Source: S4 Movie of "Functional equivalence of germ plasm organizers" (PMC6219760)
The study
The authors compare Bucky ball (Buc) from zebrafish with Oskar from Drosophila, two proteins that organize germ plasm, in zebrafish embryos, oocytes and cultured cells. Part of the work asks about the physical state of the aggregates that Buc forms.

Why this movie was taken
1,6-hexanediol is an aliphatic solvent reported to dissolve hydrogel-like protein assemblies but not amyloid-like ones. Ovaries of Buc-GFP transgenic females were exposed to it and imaged live by confocal time-lapse. The movie shows one stage Ib oocyte; the green object is the Balbiani body, marked by Buc-GFP (Buc expressed under its own promoter). Single panel, one colour. The caption says hexanediol for 3 hrs; another caption calls this movie a 30 min time-lapse, but the printed yellow clock runs from 0 to 02:56:59.932 (303 frames, about 35 s apart on average if evenly spaced). The concentration is not given for this movie; the main experiment used 5%. Scale bar stated as 20 µm, but none is visible in the first and last frames. An untreated oocyte was filmed separately as control.

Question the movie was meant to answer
What happens, if anything, to the Buc-GFP signal and the shape and structure of the Balbiani body during hexanediol exposure, and when?

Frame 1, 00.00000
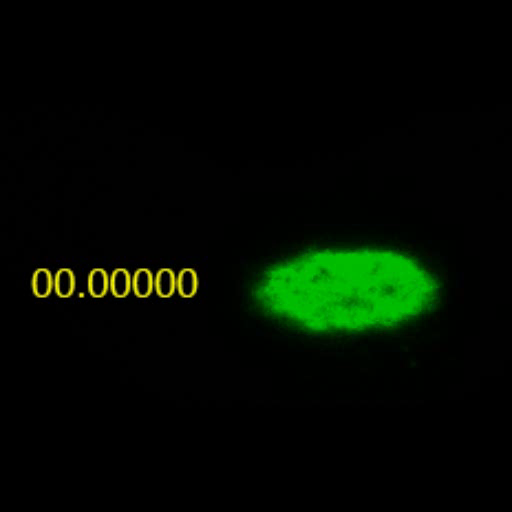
The oocyte has gathered its Buc-GFP into one large, compact Balbiani body, the membrane-free aggregate that marks the future vegetal side of the egg. From other work, Buc is needed to build this body, which collects mitochondria, ER and germ plasm RNAs beside the nucleus, carries them to the vegetal cortex and later disperses, leaving germ plasm that will specify germ cells. The Xenopus relative of Buc, Velo1, forms amyloid-like networks that hold such a body together.

Hexanediol tests the kind of bonding involved. It disrupts weak, largely hydrophobic contacts, so a liquid or hydrogel-like body should lose Buc to the cytoplasm, whereas a tightly cross-linked amyloid-like one should hold.

At clock zero the body is intact: Buc fills an elongated, lens-shaped mass with a fairly sharp boundary, while the surrounding cytoplasm, like the unlabelled nucleus, is almost dark, so little soluble Buc is detectable. Its slightly angular, non-spherical outline suits a solid-like material but does not prove it. Several dim pockets inside exclude Buc, probably because mitochondria or other membranes occupy them. The signal looks close to saturated, so a modest early loss of Buc could go unseen; outline, pockets and cytoplasmic signal are useful additional readouts.

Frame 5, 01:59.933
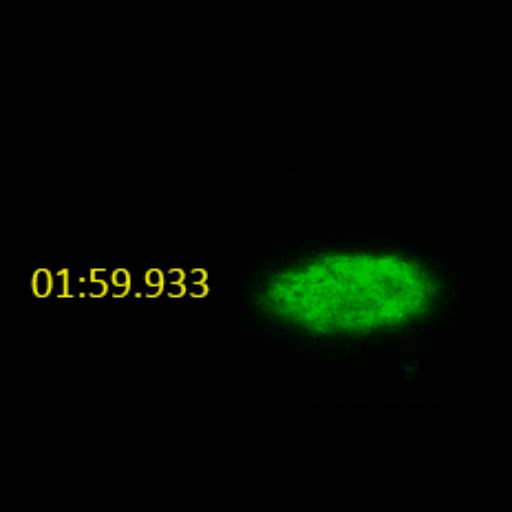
The Balbiani body is losing Buc-GFP signal but not coming apart. Over these two minutes the signal falls step by step, and the near-uniform, almost saturated mass becomes a mottled one, with denser Buc patches separated by dimmer gaps. The rim softens and its brightest part draws in slightly, yet the elongated, tapered outline persists: the body neither rounds up, as a relaxing liquid might, nor breaks into fragments.

Hexanediol may be releasing a weakly held fraction of Buc from a more resistant scaffold. The surrounding cytoplasm does not visibly brighten, but the released protein could be too dilute to detect. Bleaching by repeated scanning could equally dim the body, and a lower signal would by itself unmask texture hidden by saturation. The original pockets blur and change shape while a faint speck nearby becomes slightly clearer, so some focal drift is also likely. Dissolution is therefore not yet shown; a lasting loss of the outline would be stronger evidence.

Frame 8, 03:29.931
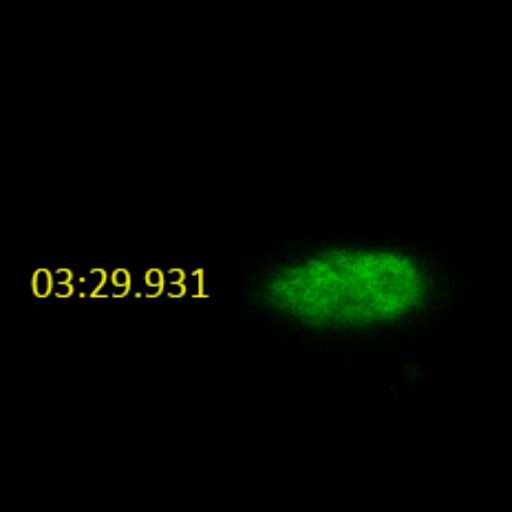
The Balbiani body keeps losing Buc-GFP signal gradually over these 90 seconds while staying in one piece. The fading is uneven: the middle and the flank on the speck's side dim most, while denser Buc persists around the pocket near the blunt end. That pocket remains recognizable throughout, so Buc is not visibly flowing in to fill it, although an organelle occupying it would also keep it open.

The blunt end draws in and the bright area becomes slightly smaller, but the tapered shape survives. Hexanediol may be stripping loosely held Buc from the edge and interior of a firmer network; shrinkage of the oocyte in the solvent is another possibility. Uniform bleaching alone would not readily explain the patchiness, but a change of focal plane could, and a dimmer edge would make the body look smaller. The body and nearby speck also shift slightly apart, consistent with tissue movement or deformation. The cytoplasm still shows no obvious gain of Buc, so dissolution remains unproven.

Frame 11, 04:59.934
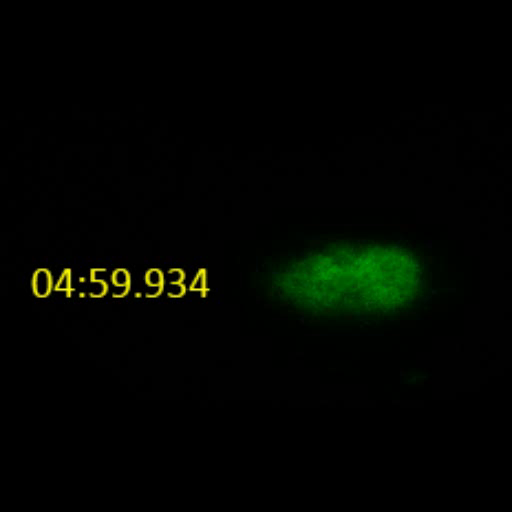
The Balbiani body goes on losing Buc-GFP signal, without a sudden collapse, and it remains a single tapered mass. Over these 90 seconds its section loses more than a third of its signal, and it is now about a fifth shorter and a quarter narrower than at the start. The dimming is strongest along the speck-side flank and toward the tapered end. A dim indentation also becomes clearer on the opposite flank, leaving the middle poorer in Buc than the blunt half. A dense patch beside that indentation keeps its place throughout, so the interior is not visibly mixing as a freely flowing liquid would.

The pocket near the blunt end, used earlier as evidence against inflow, shrinks to a slit and then almost disappears. Buc could have entered it, but a different optical plane is at least as likely, since the whole outline contracts, its rim blurs and the body and speck separate further: a section sliding off the widest part of the body would look like this. Bleaching alone fits less well, because it should slow as GFP is used up, whereas the fraction lost per minute has risen. Early saturation hides part of that course. Hexanediol may be releasing a looser fraction of Buc, but the cytoplasm gains no detectable signal, so loss of signal cannot be equated with dissolution.

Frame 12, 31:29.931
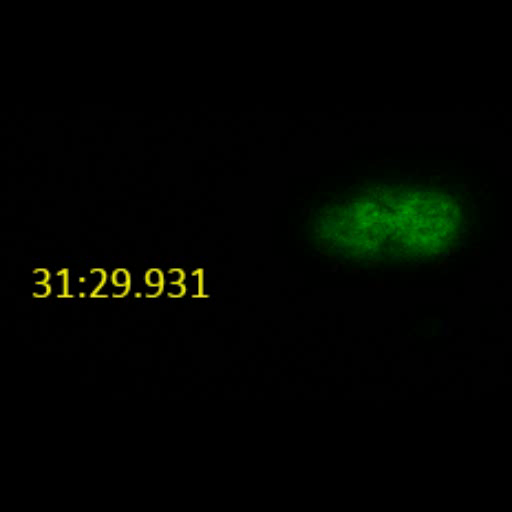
The Balbiani body has survived to 31 minutes in hexanediol as one mass, about 27 µm long and 12 µm wide, nearly the length and width it had at five minutes. Nothing is shown between 04:59 and 31:29, so how it got here is not recorded. A shorter companion movie of the same body (S2) runs to 05:29 and shows it still dimming and contracting, to slightly less signal than it has now. The loss must therefore have stopped or partly reversed in the gap, and steady erosion from the rim looks unlikely.

Inside, Buc stands out as denser strands and patches around Buc-poor gaps, and the indentations on the two flanks have deepened, leaving a bridge of Buc between the halves. The interior pattern from five minutes is still recognizable, including the dense patch beside one indentation and the one in the blunt half. Its survival across 26 minutes argues against liquid-like mixing and favours a solid-like network. Hexanediol may have removed a loose fraction early and left a resistant scaffold, but the rim is still blurred, so the plane probably still lies off the widest part of the body. The body and speck shift broadly together, probably tissue drift or repositioning, and the cytoplasm still gains no detectable Buc.

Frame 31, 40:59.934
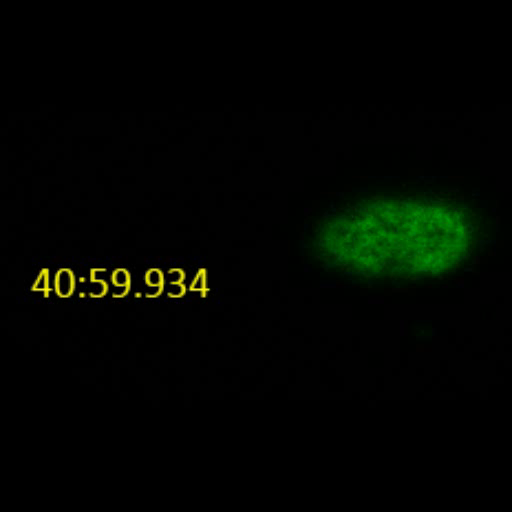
The Balbiani body stops losing Buc-GFP and instead regains signal and size in this section between 31 and 41 minutes of hexanediol. The section grows by about a third in area, from roughly 27 by 12 µm to 30 by 14 µm, and its total signal rises by a similar fraction while average brightness rises only slightly. The cytoplasm gains no detectable Buc.

The flank indentations stay marked for about three minutes, then become shallower, while the tapered end regains signal and a sharper edge. Buc now appears as a fine mesh around many small Buc-poor holes, which are probably sites of mitochondria or other membranes. Refilling by flowing Buc should blur such texture, yet much of the pattern persists as the edge sharpens, so a section returning toward a wider part of a stiff body is the likeliest reading. Swelling or fresh recruitment of Buc could also enlarge the outline but would not readily sharpen the rim. At least part of the early shrinkage and dimming was therefore probably focal, not lasting Buc loss. A persistent mesh fits a solid-like scaffold, without proving amyloid bonding.

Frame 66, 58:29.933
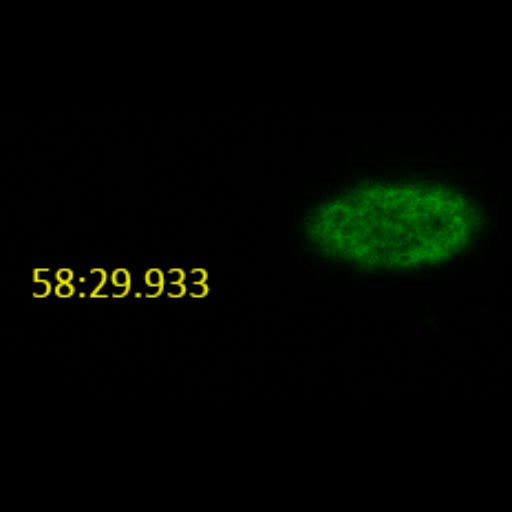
The Balbiani body still resists hexanediol at 58 minutes: Buc-GFP stays in one coherent mass, total signal in the section is slightly higher rather than lower, and the cytoplasm still gains no detectable Buc. Rather than eroding, the section grows by more than a quarter in area, to about 32 by 16 µm, and its flanks fill out to a smoother oval. The growth comes in two steps, one by about 45 minutes and another after about 55 minutes, with a plateau between. It remains about twice as long as wide, so it is not rounding up like a relaxing droplet. Mild swelling of a loosened network is possible, but a section nearer the body's widest plane is more likely, since the edge sharpens and the speck fades too.

The Buc mesh persists. A Buc-poor hole near the tapered end, visible from about 44 minutes, ends up ringed by denser Buc, probably around an organelle. Another opens near the blunt end in the last few minutes, perhaps the early pocket returning to focus, which would make its earlier disappearance focal rather than inflow. The middle now looks slightly poorer in Buc than the periphery, as it would if the section were passing from a Buc-rich outer layer into the body. This late change is too brief to call core dissolution.

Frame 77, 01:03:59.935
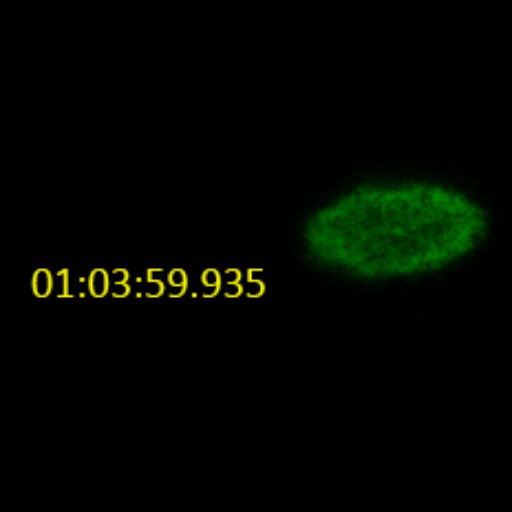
The Balbiani body still holds together at about 64 minutes, while its Buc-GFP now looks more clearly concentrated toward the periphery. The interior gradually becomes dimmer than a rim of denser Buc, extending the contrast first suspected at 58 minutes. The core is not empty, however: fine Buc strands still cross it, and the cytoplasm gains no detectable signal.

The section also enlarges by nearly a fifth in area in five and a half minutes, to about 35 by 18 µm, and its edge sharpens. The interior pattern is largely exchanged: the Buc-ringed hole near the tapered end and the hole near the blunt end both fade within minutes, and the nearby speck is lost. Together these fit an optical section moving deeper into a body with a Buc-rich outer layer better than Buc leaving the core in place. Hexanediol loosening the core remains possible; bleaching alone should not favour the centre so strongly.

The formerly blunt end becomes more pointed with a slight tilt. This is the opposite of droplet rounding, and fits a stiff body turning or drifting through focus.

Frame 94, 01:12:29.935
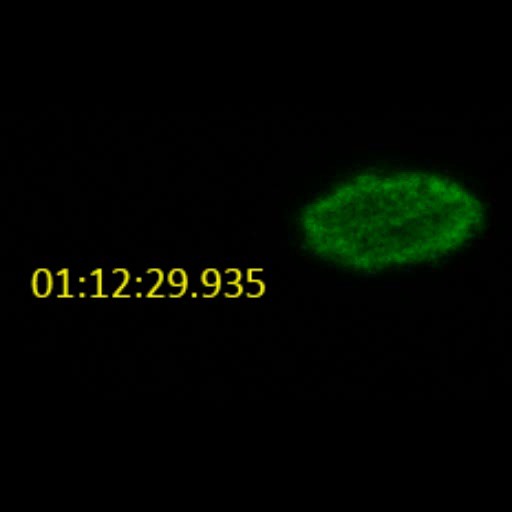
The Balbiani body still resists hexanediol at 72 minutes: Buc-GFP stays in one elongated mass, its section grows only a few percent more, and the cytoplasm gains no detectable signal. The contrast between a Buc-rich rim and a Buc-poorer core becomes clearer. The core dims modestly and ends with elongated dim gaps running along the body's long axis, though fine Buc strands still cross it.

A dense Buc patch on one shoulder of the rim sharpens early and then keeps its place, with a dimmer notch beside it, and a small central Buc spot remains recognizable until it weakens near the end. Such stable landmarks argue against liquid mixing. The rest of the core pattern is only partly conserved and the body's edge still sharpens, so the optical plane has probably not settled, and focal drift remains a good explanation for the modest core dimming.

Hexanediol may be loosening Buc inside a firmer outer network. Alternatively, this section may simply cross a core crowded with mitochondria and other membranes. Overall, the scaffold is persisting rather than dissolving.

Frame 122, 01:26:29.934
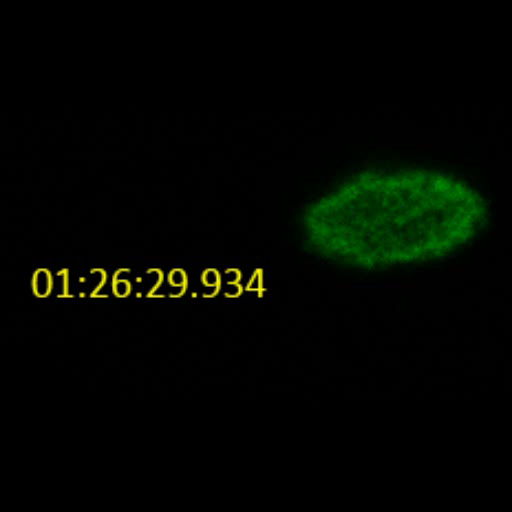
The Balbiani body is unchanged in substance at 86 minutes of hexanediol: Buc-GFP stays in one elongated mass, the overall signal is at most slightly lower, and the cytoplasm still gains no detectable Buc.

The contrast between Buc-rich rim and Buc-poorer core is reversible. Within about two and a half minutes the core and rim become more alike, the dense shoulder patch weakens and the profile gets slightly smaller; by about 82 minutes the patch, the clearer rim and nearly the earlier size are back. Much of the earlier core pattern returns with them. Buc leaving and rebuilding the same pattern is unlikely, so the section probably moved through a stiff body and returned. The case for hexanediol loosening the core is therefore weakened further.

The central Buc spot also reappears, and a Buc-poor hole near the shoulder-side end, probably organelle-filled, persists for about 12 minutes. Such lasting landmarks fit a solid-like network with little internal flow.

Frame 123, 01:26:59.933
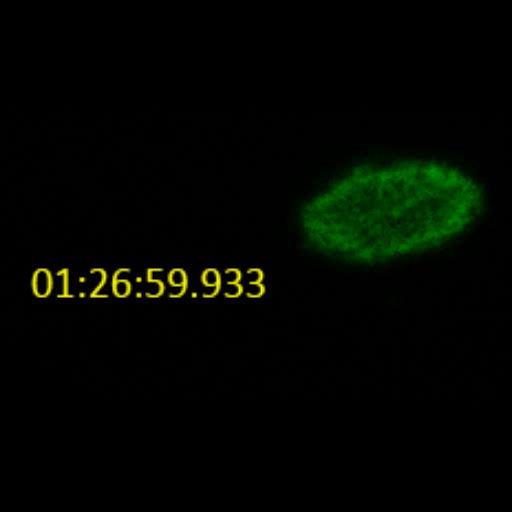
The Balbiani body moves as one stiff-looking piece over these 30 seconds, without changing in substance. It shifts slightly and turns by a few degrees, the shoulder-side end swinging more than the opposite end, while its length, width and overall Buc-GFP signal stay about the same. The dense shoulder patch, the central Buc spot with its short strand, and the Buc-poor hole near the shoulder-side end turn together and keep their spacing, so the interior shows no visible shear or mixing.

The whole oocyte or ovary piece probably drifted in its bath, but with the oocyte outline unlabelled, turning of the body inside the cytoplasm cannot be excluded. Passive drift would carry a viscous droplet along too, so this is only modest support for a solid-like network. The hole looks a little softer, within what a small focal shift would give. Buc still does not appear in the cytoplasm, so hexanediol is not visibly dissolving the scaffold at 87 minutes.

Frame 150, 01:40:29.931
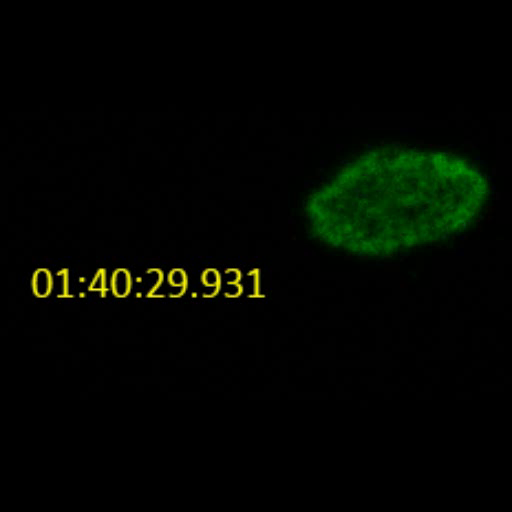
The Balbiani body still resists hexanediol at about 100 minutes: Buc-GFP stays in one elongated mass of almost unchanged length, with no clear overall dimming, and the cytoplasm gains no detectable Buc.

The dense shoulder patch keeps its place for the whole 13 minutes and becomes better defined, with a dimmer notch beside it. In the core, the strands and pockets change mainly in the first six or seven minutes, when different small Buc-poor pockets appear; the new pattern then largely holds. Fixed landmarks and a pattern that settles rather than keeps churning again fit a solid-like network with little internal flow.

The outline broadens by about a tenth of its width at most, to about 20 µm. Both flanks move slightly outward, mostly in the first ten minutes, and the shoulder-bearing flank then adds a low bulge near mid-body by about 01:41, while the end away from the shoulder narrows. Slight swelling is possible, but a tilted or shifted section through a stiff, irregular body is likelier, since the core pattern is exchanged at the same time and the rim sharpens. The body becomes more angular rather than smoothly rounded. That core contrast still does not demonstrate loss of Buc.

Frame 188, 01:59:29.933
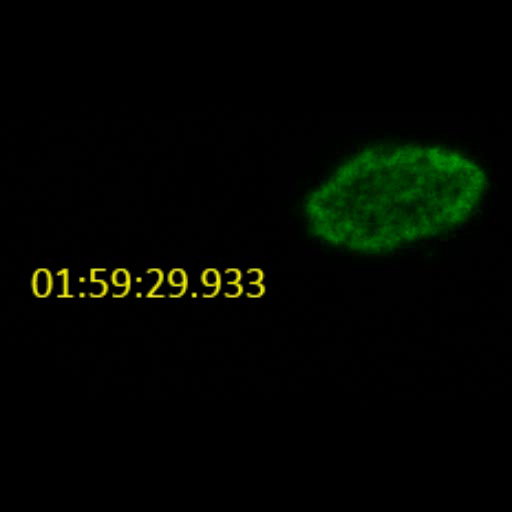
The Balbiani body still resists hexanediol at two hours: over these 19 minutes Buc-GFP stays in one angular, elongated mass with its length and total signal essentially unchanged and no diffuse gain in the cytoplasm. Given how long the body has been exposed, slow dissolution now looks less likely than a stable resistant scaffold, as long as the solvent really reached the oocyte.

The dense shoulder patch and its adjoining notch keep their place. So does the fine mesh of the core: apart from small rotations of the whole body, its strands and holes at two hours match those at 01:40 almost as closely as two frames taken 30 seconds apart. Buc structures a micrometre or so across are thus not mixing over 19 minutes, the most direct sign here of a solid-like interior. An extremely viscous one could also look like this, and organelles caught in the mesh may help hold the pattern. The mid-body bulge persists until about 01:53, then retreats by about a micrometre, so progressive local swelling is not supported.

A very faint speck beside the flank opposite the shoulder ends up closer to it. It could be a small Buc granule, but whether it is the speck seen earlier is uncertain, and nothing shows that it broke off the body.

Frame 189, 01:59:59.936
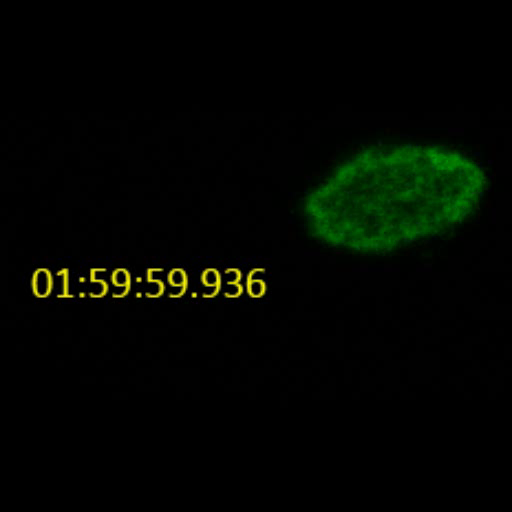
The Balbiani body does not visibly change over these 30 seconds, two hours into hexanediol. Buc-GFP stays in the same angular, elongated mass, with the dense shoulder patch, its adjoining notch and the Buc-rich rim all in place, and the cytoplasm gains no detectable Buc. The fine strands in the core differ only slightly, no more than noise or a tiny focal shift would produce, and the faint speck beside the flank is barely detectable.

So short an interval adds little on its own, since even a viscous body could look unchanged over 30 seconds. It does show that no abrupt collapse begins here, and it extends the long persistence that favours a resistant, solid-like Buc scaffold, provided hexanediol reached the oocyte.

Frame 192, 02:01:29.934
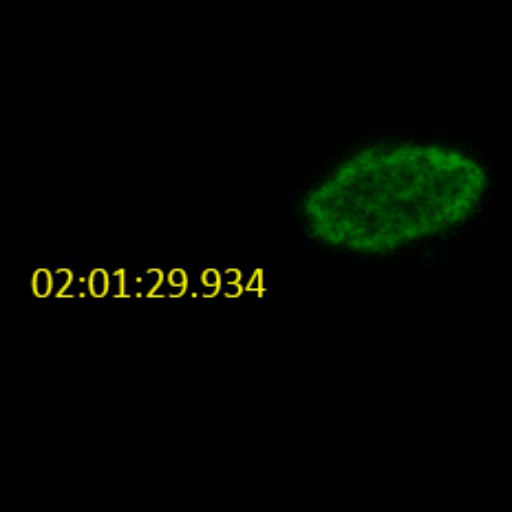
The Balbiani body again shows no substantive change over these 90 seconds, so two hours of hexanediol still has not brought on a collapse. Buc-GFP stays in one elongated, angular mass with the same length, width and tilt, and the dense shoulder patch, its adjoining notch and the Buc-rich rim keep their places. The cytoplasm gains no detectable Buc.

The core keeps its mesh too. A small Buc-poor hole toward the end away from the shoulder, already there before this interval, stays open, and the strands around it hold their positions, differing no more than noise would allow. An organelle probably occupies that hole. The faint speck beside the opposite flank stays close to the detection limit and does not visibly grow, so Buc is not seen accumulating there. The persistence still fits a resistant scaffold, but this short interval cannot separate solid-like from very viscous material.

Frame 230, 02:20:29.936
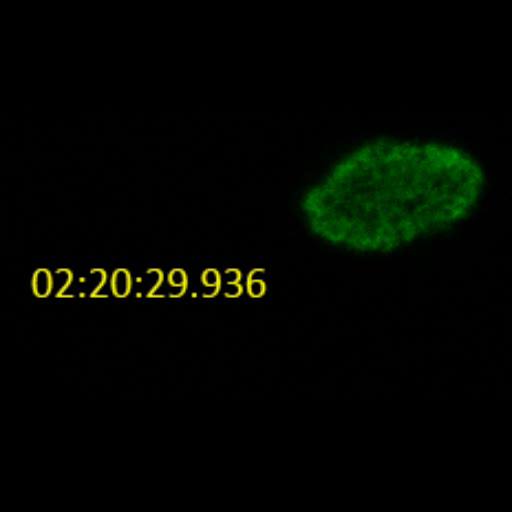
The Balbiani body still resists hexanediol at 140 minutes, but its outline slowly changes. Buc-GFP stays in one elongated mass of nearly unchanged length, with no clear dimming, and the cytoplasm gains no detectable Buc.

From about 02:11, the mid-body bulge on the shoulder-bearing flank grows again, by about 1.5 µm in ten minutes, after its retreat just before two hours. The end away from the shoulder stands out as a short nose behind a shallow concavity. A bulge that rises, falls back and rises again suggests a section tilting through a stiff, irregular body more than steady swelling. The faint speck beside the opposite flank disappears after about 02:08, and the core mesh is only partly the one seen at two hours, which also points to a shift in plane. The dense shoulder patch stays in place and keeps its brightness relative to the rim, so Buc is not being lost there.

The body becomes more irregular rather than rounder, unlike a relaxing droplet. A softening network could swell unevenly, but without fragmentation or released Buc, a resistant scaffold still fits best.

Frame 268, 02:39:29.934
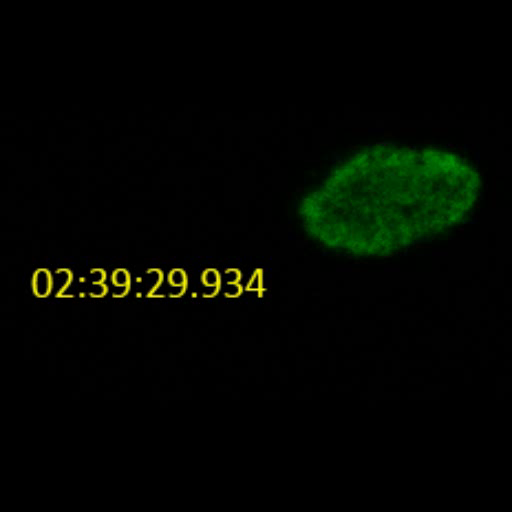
The Balbiani body still resists hexanediol at nearly 160 minutes. Over these 19 minutes Buc-GFP stays in one irregular, elongated mass of almost unchanged length and width, with no clear dimming, and the cytoplasm gains no detectable Buc.

The mid-body bulge, the short nose and the shallow concavity between them all persist with little further growth, so progressive swelling is not supported. The dense shoulder patch stays in place at nearly constant brightness. The bulge does not fall back this time, so a small, lasting deformation of the body remains possible alongside a tilted section.

The core mesh holds as well: its strands and Buc-poor holes at 02:39 match those at 02:20 almost as closely as two consecutive frames do. A fixed mesh, together with an irregular outline and a concavity that last this long without smoothing, argues against a readily relaxing or mixing liquid. They fit a solid-like Buc network, provided hexanediol reached the oocyte. The whole body drifts slightly, probably with the tissue.

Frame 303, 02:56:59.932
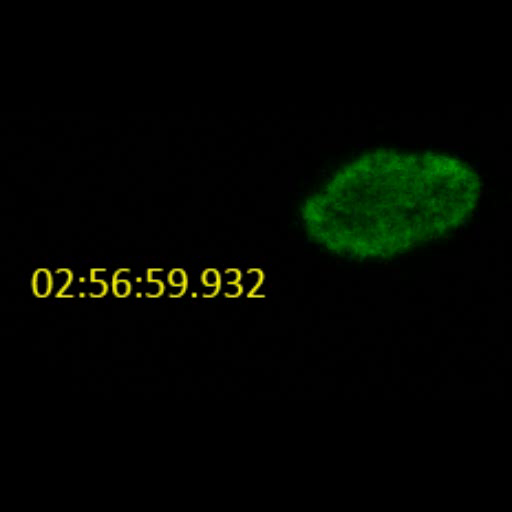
The Balbiani body ends the movie intact after nearly three hours in hexanediol. Over these last 17 minutes Buc-GFP stays in one irregular, elongated mass of almost unchanged length and width, with no detectable dimming, and the cytoplasm gains no detectable Buc. The dense shoulder patch and its notch keep their places, and most of the core mesh remains recognizable. The concavity beside the short nose looks slightly sharper by the end, but nothing pinches off, and a small tilt or focal shift could explain it. The bulge still does not grow, so progressive swelling remains unsupported.

Across the whole exposure, the signal fell by about two thirds in the first five minutes, then the section widened again and its total signal partly recovered, to a little under half the starting value, where it stayed for almost two hours. The body ends at least as long and wide as it began, about 36 by 20 µm, so the early contraction was probably largely focal. Local brightness did not recover, so an early release of a loose Buc fraction is possible. Simple bleaching at a constant rate is not a good explanation, since hundreds of later scans hardly dimmed the rim, unless the settings changed in the unrecorded gap. The persistence fits a solid-like, possibly amyloid-like network rather than a hydrogel sensitive to this solvent. It does not prove amyloid bonding, and this movie alone cannot show that the solvent reached the oocyte.

